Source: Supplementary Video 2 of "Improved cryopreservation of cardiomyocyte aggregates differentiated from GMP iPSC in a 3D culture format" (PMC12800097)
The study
The authors differentiate a human induced pluripotent stem cell line (R26) into cardiomyocyte aggregates in 3D suspension culture, freeze them in different media, with or without Y-27632 pre-treatment, and compare them before freezing and after thawing.

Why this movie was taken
It is part of the functional tests. The file most likely matches Extended Data Video 3, a fresh, never-frozen aggregate at differentiation day 14 under electrical stimulation. The numbering is ambiguous: the frame size fits the stimulation camera, but a thawed aggregate under stimulation cannot be ruled out. Single panel, greyscale transmitted light, no fluorescent marker; 181 frames, 672 by 512 pixels. In the stimulation tests, aggregates sit in a salt buffer containing calcium, with electrodes placed directly in it; pulses are 10 mA at 0.5 or 1 Hz (which one applies here is not stated). Frame interval, scale and pulse times are not given, and no clock or scale bar is visible in the frames supplied.

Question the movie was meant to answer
Does the aggregate move or change shape during electrical stimulation, and if so, where, how often and how regularly?

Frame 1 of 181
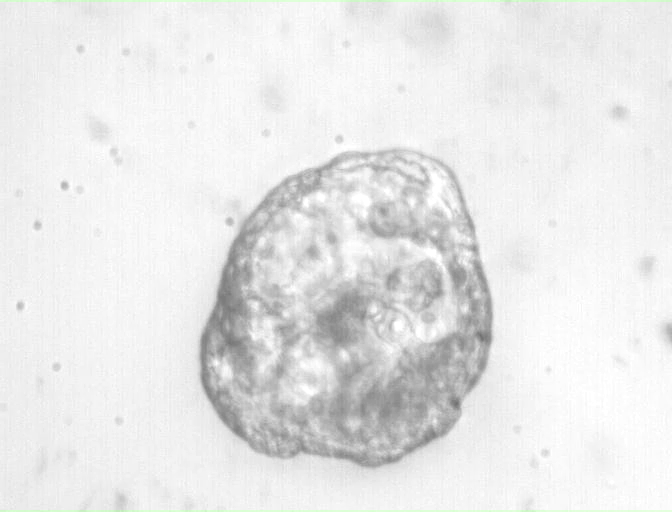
The tissue here is a compact aggregate of cardiomyocytes derived from human iPSCs, probably with some non-myocyte cells mixed in, although nothing in this unlabelled image identifies cell types. In iPSC-derived cardiomyocytes generally, a depolarisation opens L-type calcium channels, the entering calcium is joined by release from internal stores [PMC3069979], and calcium binding to troponin lets myosin pull on actin until calcium is pumped away again. Gap junctions pass the depolarisation between neighbours, so a well-coupled aggregate contracts as one unit. This early after differentiation such cells are usually immature, with sparse T-tubules and often their own pacemaker activity. Field pulses therefore test whether the tissue is excitable and can follow an imposed rhythm, while calcium in the buffer supports contraction.

The aggregate looks cohesive: a continuous, gently lobed margin encloses it, with few cells shedding from its edge. Its interior is uneven, with dense areas that are probably thicker or more tightly packed tissue, and a clearer pocket holding rounded, vesicle-like bodies that may be a fluid-filled cavity. If so, force may reach the surface unevenly. One still cannot show whether the tissue is relaxed or mid-contraction, so this outline and these internal landmarks serve only as a provisional reference for later movement.

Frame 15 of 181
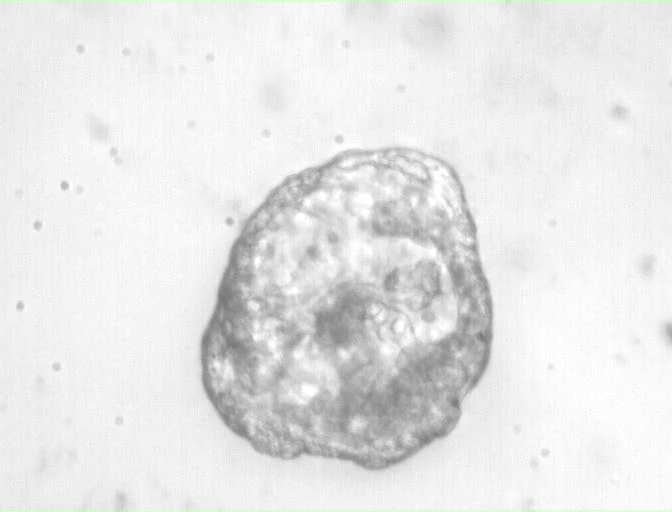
The aggregate begins a contraction late in this interval, after a quiet spell. Its cells hold position until about frame 11, start shifting by frame 12 or 13, and are clearly rearranged by frame 15. Particles in the surrounding buffer stay put, so the tissue itself is deforming.

Different parts move by different amounts. The lower lobe and the dense tissue beside it slide sideways by a little over 1% of the aggregate's width, and the lobe also moves outward. The upper margin moves outward too, so the outline lengthens slightly and does not shrink. The flanks follow less. The dense core and the clear pocket stay almost in place or shift slightly the other way, while their texture changes strongly: the rounded bodies crowd together and the core darkens. Shortening myocytes are probably pulling the dense lower tissue past a softer or fluid-filled centre and squeezing the aggregate into a longer shape; tissue moving through the focal plane could explain part of the changed texture.

The preceding stillness suggests that the first frame showed a relaxed state. A synchronised calcium rise is the likely trigger, but without pulse times, neither pacing nor a spontaneous beat can be assigned, and frame 15 may not be the peak.

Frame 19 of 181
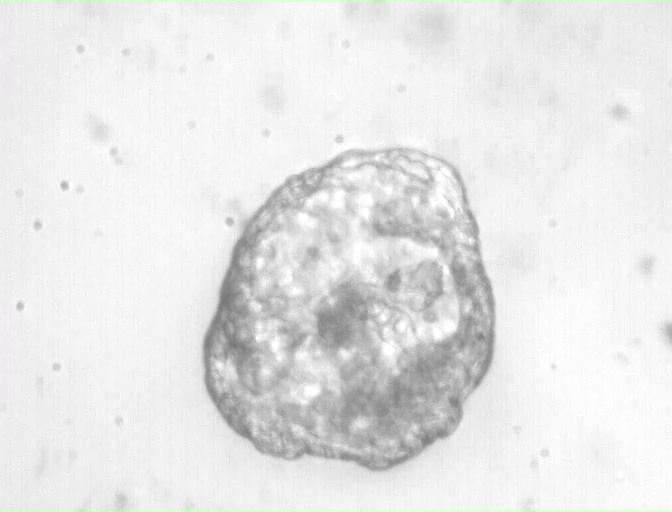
The aggregate is still moving away from rest here: its whole body shifts sideways while its change of shape levels off. The flank beside the thinner tissue moves inward and the opposite flank moves outward by a similar amount, each roughly three quarters of the way to the shift it will need to reverse if this is a beat; the lower lobe has moved furthest, about 2.5% of the aggregate's width. The outline is near its longest around frames 16 to 17 and then begins to shorten. The aggregate is therefore translating or rolling more than shrinking.

The dense core looks more compact, and the small dark spots in the thinner tissue above it fade, probably as cells move out of the focal plane. The bodies in the clear pocket now travel with the core in the direction of the flanks and have not clearly rounded up again.

The fast change of shape probably marks the main shortening of the myocytes. The slower shift could be the body rocking on the dish, viscous tissue passing on the earlier pull, or late contraction of some regions. No reversal of the flanks is visible yet, so whole-body relaxation has not begun.

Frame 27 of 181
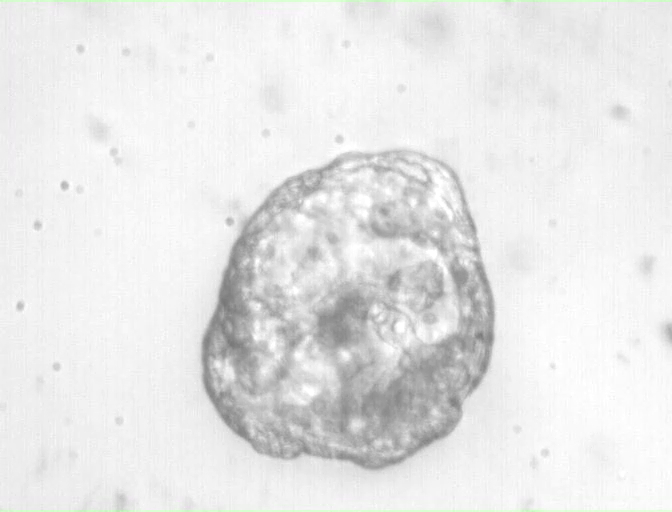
The aggregate reaches its greatest sideways displacement early in this interval, at about frames 21 to 22, and only then turns back and relaxes. The flank beside the thinner tissue first moves a little further inward and the opposite flank further outward, to nearly 2% of the aggregate's width, before both reverse; by frame 27 somewhat more than half of that shift has been undone. The outline had already lost much of its extra length by the turn, so the shape recovers before the body returns.

The bodies in the clear pocket separate into rounder, distinct outlines, the dense core softens at its edges, and a paler, streaked band opens between the core and the dense tissue below. Small dark spots fade further until the turn and then sharpen again in the upper tissue, so cells there are probably returning to the focal plane.

Myocytes are probably lowering cytosolic calcium and releasing cross-bridges, while stretched matrix and compressed neighbours recoil elastically. Viscous drag inside the soft interior could also slow the return, so this decay need not follow calcium clearance directly. Movement has not stopped by frame 27, so full recovery of the resting layout is still unproven.

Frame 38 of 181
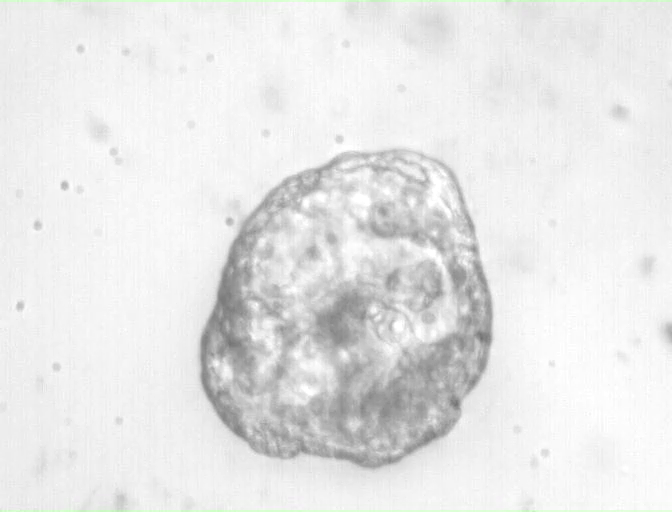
The aggregate is in the late, decelerating tail of relaxation, with most of the remaining movement before about frame 33 and only slight drift from 34 to 38. The bodies in the clear pocket become rounder and more distinct, and the paler streaked band below the dense core broadens a little. The flank beside the thinner tissue eases outward while the opposite flank draws slightly inward, reversing both sides of the earlier shift, so the small roll is probably being undone along with the internal deformation.

Few cross-bridges are probably still bearing load, leaving elastic recoil and viscous creep of the soft interior to finish the return. The rounded bodies resemble the resting arrangement, although residual drift means complete recovery is not certain.

No second contraction begins, so the next beat must come at least 25 frames after the onset near frame 13. Without a frame interval, this cannot separate 0.5 Hz from 1 Hz pacing, or pacing from spontaneous beating.

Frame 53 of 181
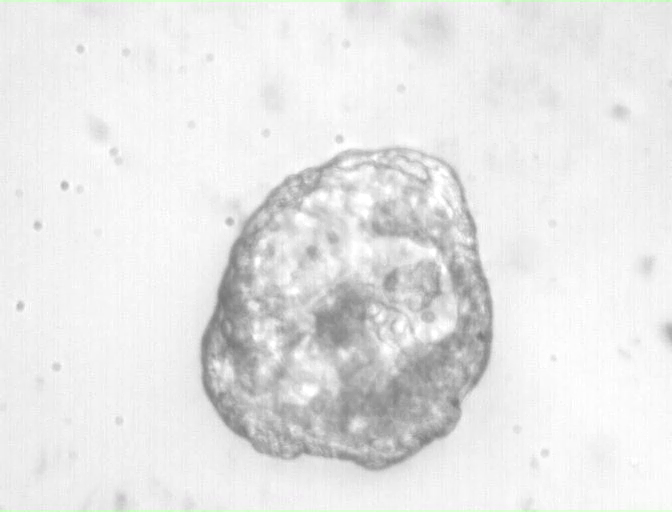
The aggregate holds its resting layout and then starts a second contraction. From frame 38 to about 50 the tissue is almost still, with the rounded bodies distinct and the pale streaked band open, so relaxation had essentially finished. By frame 53 the cells deform abruptly: the bodies in the clear pocket crowd and distort, the dense core darkens, and dense tissue spreads across the streaked band. The lower lobe and the dense tissue beside it slide sideways by a little over 1% of the aggregate's width while the lobe and the upper margin move outward, so the outline lengthens.

This repeats the first event closely. The core and pocket again change texture but hardly move, the flanks follow slowly, and the lower tissue travels furthest. The same regions are probably shortening through the same coupled network, rather than separate patches twitching at random. The quiet phase gives calcium handling and membrane channels time to recover before the next depolarisation.

Onset to onset is about 39 frames. A single interval cannot show regularity, and it fits either a paced beat or a spontaneous one.

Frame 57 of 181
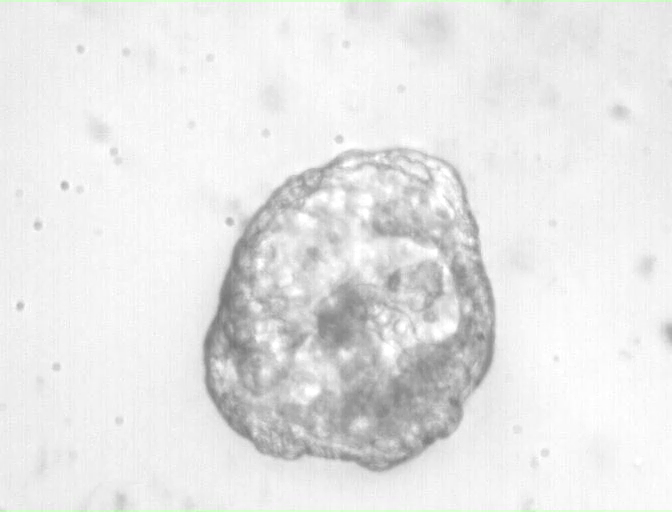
The aggregate passes from the abrupt phase of its second contraction into a slower one, with different parts of the tissue out of step. The outline is longest at about frame 55, then starts to shorten, while the whole body keeps shifting: the flank beside the thinner upper tissue draws inward, the opposite flank moves outward, and the small dark spots in that tissue fade steadily. The aggregate is therefore still translating or rolling away from rest. Meanwhile, some of the crowded bodies in the clear pocket already look a little rounder, while the dense core stays compact.

This closely repeats frames 15 to 19, supporting a reproducible contraction path. Force may already be falling near the pocket while viscous tissue or later-activated myocytes keep the rest moving; rotation through the focal plane could also contribute. This does not distinguish pacing from spontaneous activity.

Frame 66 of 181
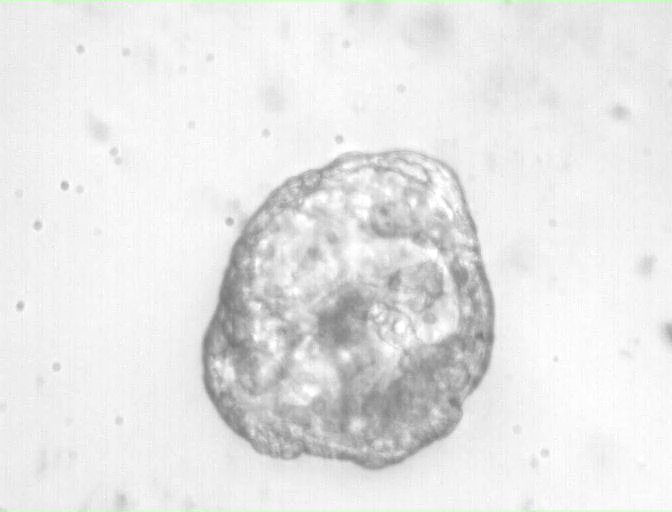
The aggregate passes its greatest whole-body displacement at about frame 60 and then relaxes, retracing the path of the first beat. The flanks first cover roughly the last third of their shift, reaching nearly 2% of the aggregate's width, and then both reverse: the one beside the thinner tissue eases outward and the opposite one draws in. The bodies in the clear pocket round up and separate throughout, the pale streaked band below the dense core reopens mainly after frame 61, and spots in the upper tissue sharpen after the turn as cells there probably return to focus.

Pocket recovery leading flank recovery supports regional differences in timing, probably as myocytes lower their calcium while the soft interior and elastic rim recoil at different rates. Later activation of some regions remains possible. The turn comes about 9 frames after onset, close to the roughly 10 of the first cycle, so relaxation as well as contraction looks reproducible. Both beats could still be paced or spontaneous, and the return is incomplete at frame 66.

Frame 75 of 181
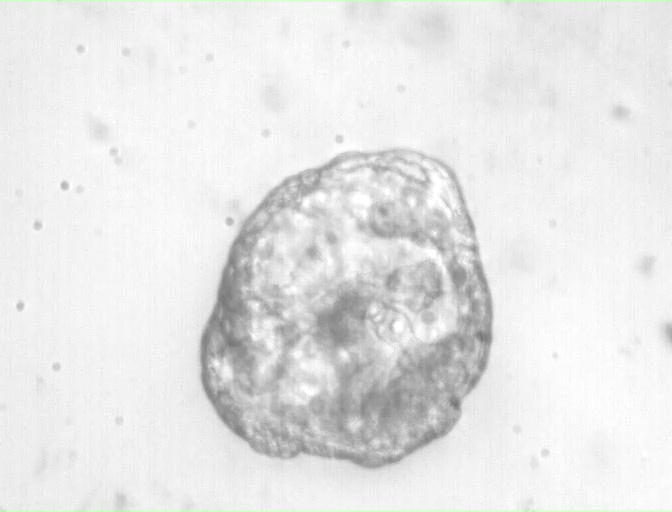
The aggregate finishes most of its second relaxation, creeping in small, same-direction steps that become hard to see after about frame 71. The flank beside the thinner tissue eases slightly outward, the opposite flank draws slightly in, and the pale streaked band below the dense core opens further. The bodies in the clear pocket, already rounded, change little, though a small dark body beside them becomes more distinct, probably by returning to focus. The pocket again settles before the rest of the tissue.

Most myocytes are probably near diastolic calcium with few loaded cross-bridges, leaving elastic recoil of the rim and viscous creep of the soft interior to complete the return. The layout closely resembles that of the first late relaxation, at a similar delay after onset, so the tissue shows no obvious lasting deformation after two beats.

No third contraction begins by frame 75. Since the previous onsets were roughly 38 to 45 frames apart, this is no missed beat; regularity remains untested.

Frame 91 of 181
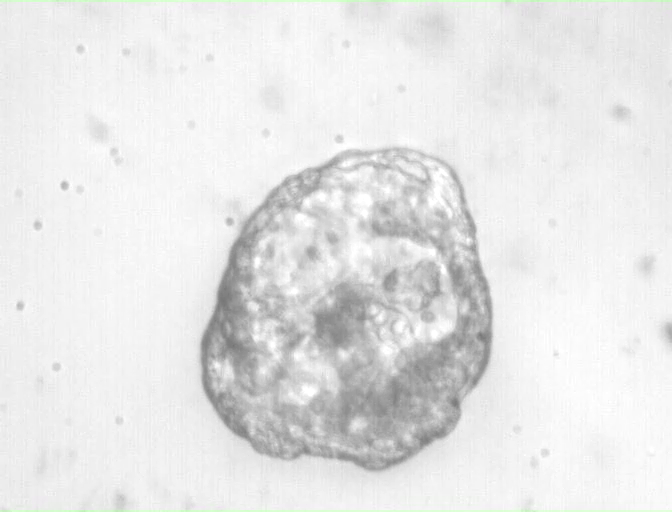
The aggregate rests and then begins a third contraction. From about frame 75 to 88 the tissue shows no contraction and no patch twitches on its own, so relaxation was essentially complete. By frame 91 the tissue has abruptly deformed: the bodies in the clear pocket crowd together, the dense core darkens, dense tissue closes over the pale streaked band, and the lower lobe and the tissue beside it slide sideways by a little over 1% of the aggregate's width while the lobe moves outward. The flanks have moved much less and the spots in the upper tissue remain sharp, so this is an early phase. The shape change again leads the slower whole-body shift, as expected if one coupled network pulls repeatedly along the same route past a centre that hardly moves.

Onset comes at about frame 89, about 38 frames after the second; the first interval was about 39. That is the first evidence of a regular rhythm. A following pacing pulse would produce this, but so could steady pacemaker cells. If it is regular, the next beat should come near frames 126 to 131.

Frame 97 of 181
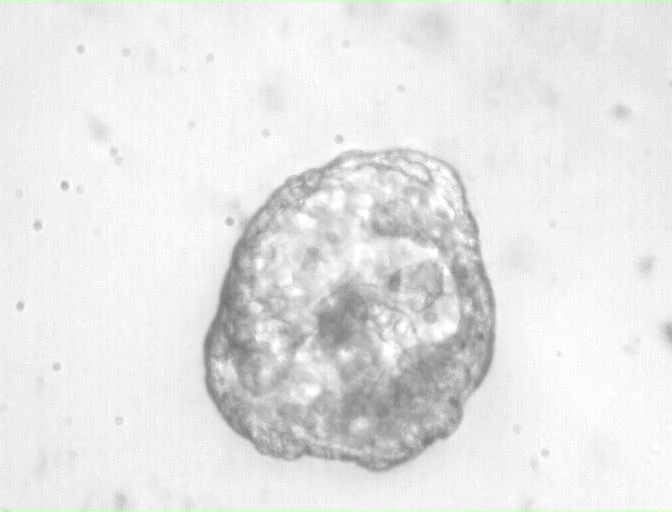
The aggregate moves from the abrupt phase of its third contraction into the slow whole-body shift seen in both earlier beats. In small steps from frame 91 to 97, the flank beside the thinner upper tissue draws inward while the opposite flank moves slightly outward, and the dark spots in that tissue blur as cells probably leave the focal plane. The aggregate is therefore again translating or rolling more than shrinking.

The core stays compact, but paler patches start to appear between it and the dense tissue below while the flanks are still moving away from rest. Some interior myocytes may already be releasing cross-bridges as calcium falls, with the viscous interior passing their earlier pull on to the rim; later-activated cells or rotation could look the same.

Three beats now share the same sequence, which favours a fixed route of activation or a fixed mechanical layout. Frame 97 may be near the greatest displacement, but no reversal is visible yet, and a repeatable path does not show whether pulses drive the beat.

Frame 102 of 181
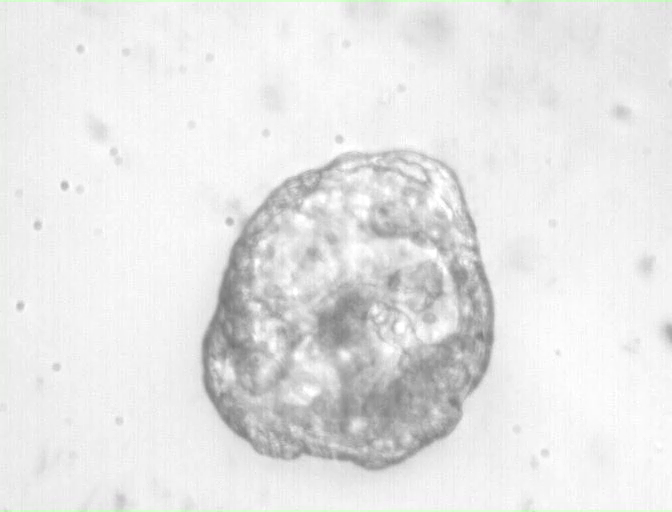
The aggregate turns from its third contraction into relaxation, with whole-body displacement peaking around frames 98 to 99. By frame 102 the flank beside the thinner upper tissue has eased outward and the opposite flank has drawn slightly in, in small same-direction steps. The bodies in the clear pocket become rounder and more separate, and the pale streaked band reopens below the dense core. Spots in the upper tissue sharpen while a dark body at the pocket's edge fades, so structures are probably crossing the focal plane as the aggregate rolls back.

Myocytes are probably clearing calcium and shedding cross-bridges, letting the compressed interior and rim recoil; viscous drag could set part of this pace. The turn comes about 9 to 10 frames after onset, as in both earlier beats, so the contraction's duration is reproducible as well as its path. The sideways shift is about 15% smaller than in the second beat although the outline lengthens as much, so the body may be swinging less freely rather than contracting less. Recovery is incomplete, and the matching time course still cannot tell a paced beat from a spontaneous one.

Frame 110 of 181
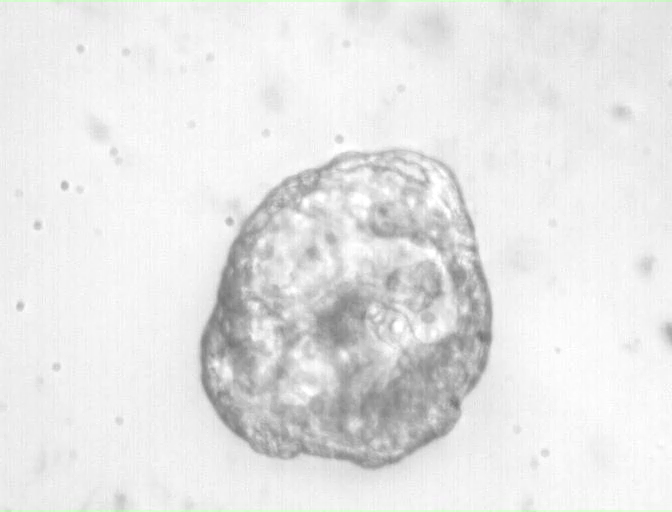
The aggregate completes most of its third relaxation, quickest up to about frame 106 and then slowing to barely visible drift. The flank beside the thinner upper tissue eases slightly further outward, the opposite flank and lower lobe draw slightly in, and paler streaks spread through the band below the dense core. The vesicle-like bodies in the clear pocket stand apart as rounded outlines, and a small dark body beside them sharpens as it did late in the second beat, so the same structures are probably returning to the same focal depth.

Most myocytes have probably lowered their calcium enough to leave few loaded cross-bridges, with recoil and viscous creep finishing the return. The slowdown comes about 15 to 19 frames after onset, close to the second beat's roughly 18 to 20, so recovery shows no obvious slowing between these beats.

No early or partial contraction interrupts relaxation. The next beat, if the rhythm holds, is still due near frames 126 to 131, so regularity and pacing remain undecided.

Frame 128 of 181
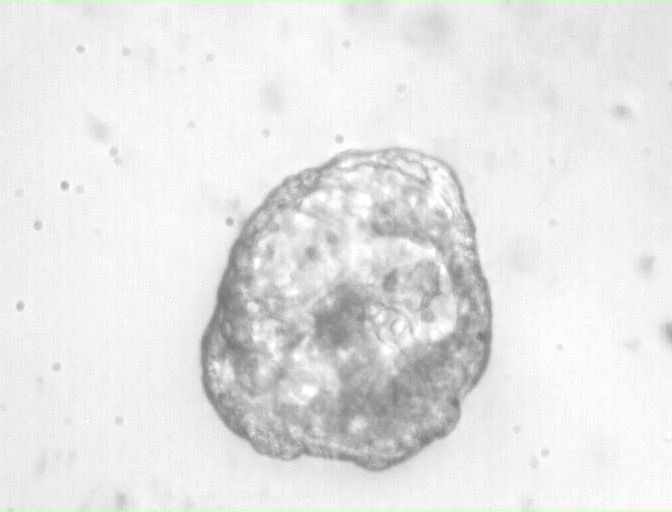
The aggregate rests fully and then fires a fourth contraction, inside the window predicted from the earlier beats. Its tissue is essentially still from about frame 113 to 125, with no isolated twitch. By frame 128 the tissue has abruptly deformed: the rounded bodies in the clear pocket crowd together, the dense core darkens, and dense tissue spreads over the streaked band. The lower lobe again slides sideways and outward by a little over 1% of the aggregate's width, while the flank beside the thinner tissue has moved much less and the spots there stay sharp, as in the early phase of the third beat.

The latest interval is about 37 frames, after earlier ones of about 39 and 38, so a near-constant period close to 38 fits all four onsets. Such one-for-one regularity would follow if each pulse depolarised the coupled myocytes, but a stable pacemaker region could produce it too. A fifth beat would be due near frames 162 to 167.

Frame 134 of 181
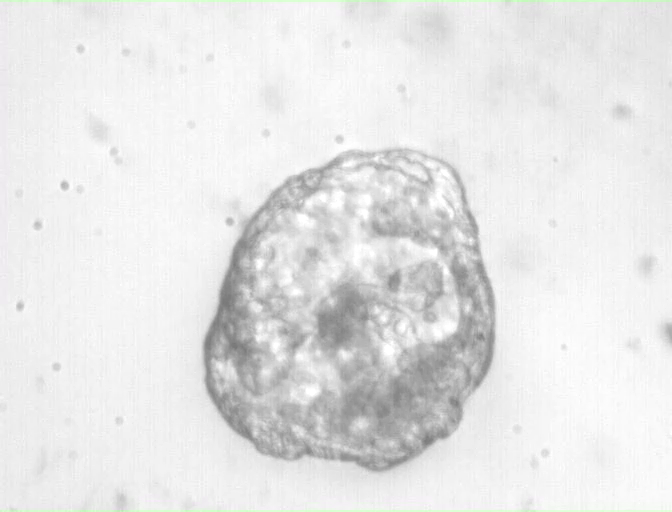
The aggregate carries its fourth contraction from fast internal shortening into the slow whole-body shift, following the earlier beats' sequence. In small steps from frame 128 to 134, the flank beside the thinner tissue draws inward and the opposite flank moves outward by a similar amount, while most buffer particles stay put. The tissue is therefore mainly translating or rolling. Spots in the upper tissue blur, probably as cells leave the focal plane.

Paler patches open below the still-compact core, and the vesicle-like bodies become slightly rounder before the flanks visibly turn back. Some interior myocytes are probably already releasing cross-bridges while the soft interior keeps passing on earlier pull; later-activated cells remain possible. The sideways shift could arise because uneven contraction rocks the aggregate against the dish floor, although that contact is not visible.

At roughly 6 to 9 frames after onset, the unreversed shift fits the earlier timing, but does not identify the beat's trigger.

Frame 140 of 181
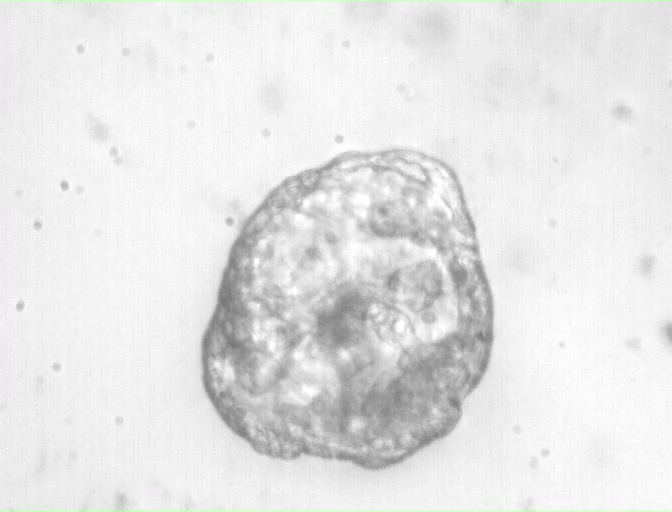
The aggregate turns from its fourth contraction into relaxation, with interior recovery again leading the return of the whole body. The bodies in the clear pocket round up and the pale streaks below the dense core spread from the start of the interval. The flanks reach their greatest displacement at about frame 136. By frame 140 the one beside the thinner tissue has eased outward and the opposite one inward. Spots in the upper tissue sharpen while the dark body at the pocket's edge fades, as in the third beat, so the aggregate is probably rolling back through the same focal depths.

Interior myocytes are probably clearing calcium and detaching cross-bridges first, with the viscous interior and elastic rim delaying the visible return; staggered activation could contribute. The turn comes about 10 frames after onset, as in the earlier beats, so contraction shows no change in duration. The sideways shift is about a fifth smaller than in the first two beats, but the outline lengthens nearly as much, so this is weak evidence for fatigue; the body may have settled against the dish or buffer instead. Recovery is still incomplete, and the trigger remains unidentified.

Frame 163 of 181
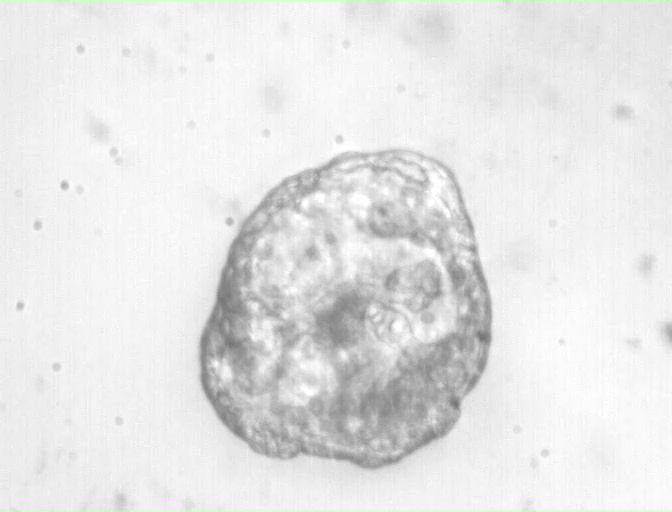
The aggregate finishes its fourth relaxation and returns to a quiet diastole. Most of the remaining recovery comes before about frame 148: the flank beside the thinner tissue eases slightly outward, the opposite flank draws in, and the pale streaked band below the dense core widens. From about frame 151 to 163 the rounded bodies, core and margin hold their resting layout, with no visible local twitch.

Most myocytes are probably at low cytosolic calcium, with few loaded cross-bridges and their sodium and calcium channels recovered from inactivation, so the tissue should be excitable again. The small dark body in the clear pocket is distinct once more, and the layout matches earlier rests, so four beats have left no obvious lasting deformation.

No fifth contraction is visible by frame 163, at least 35 frames after the fourth onset. This is still inside the predicted window of about 162 to 167, so it is not a missed beat. Stimulated and spontaneous rhythm remain indistinguishable.

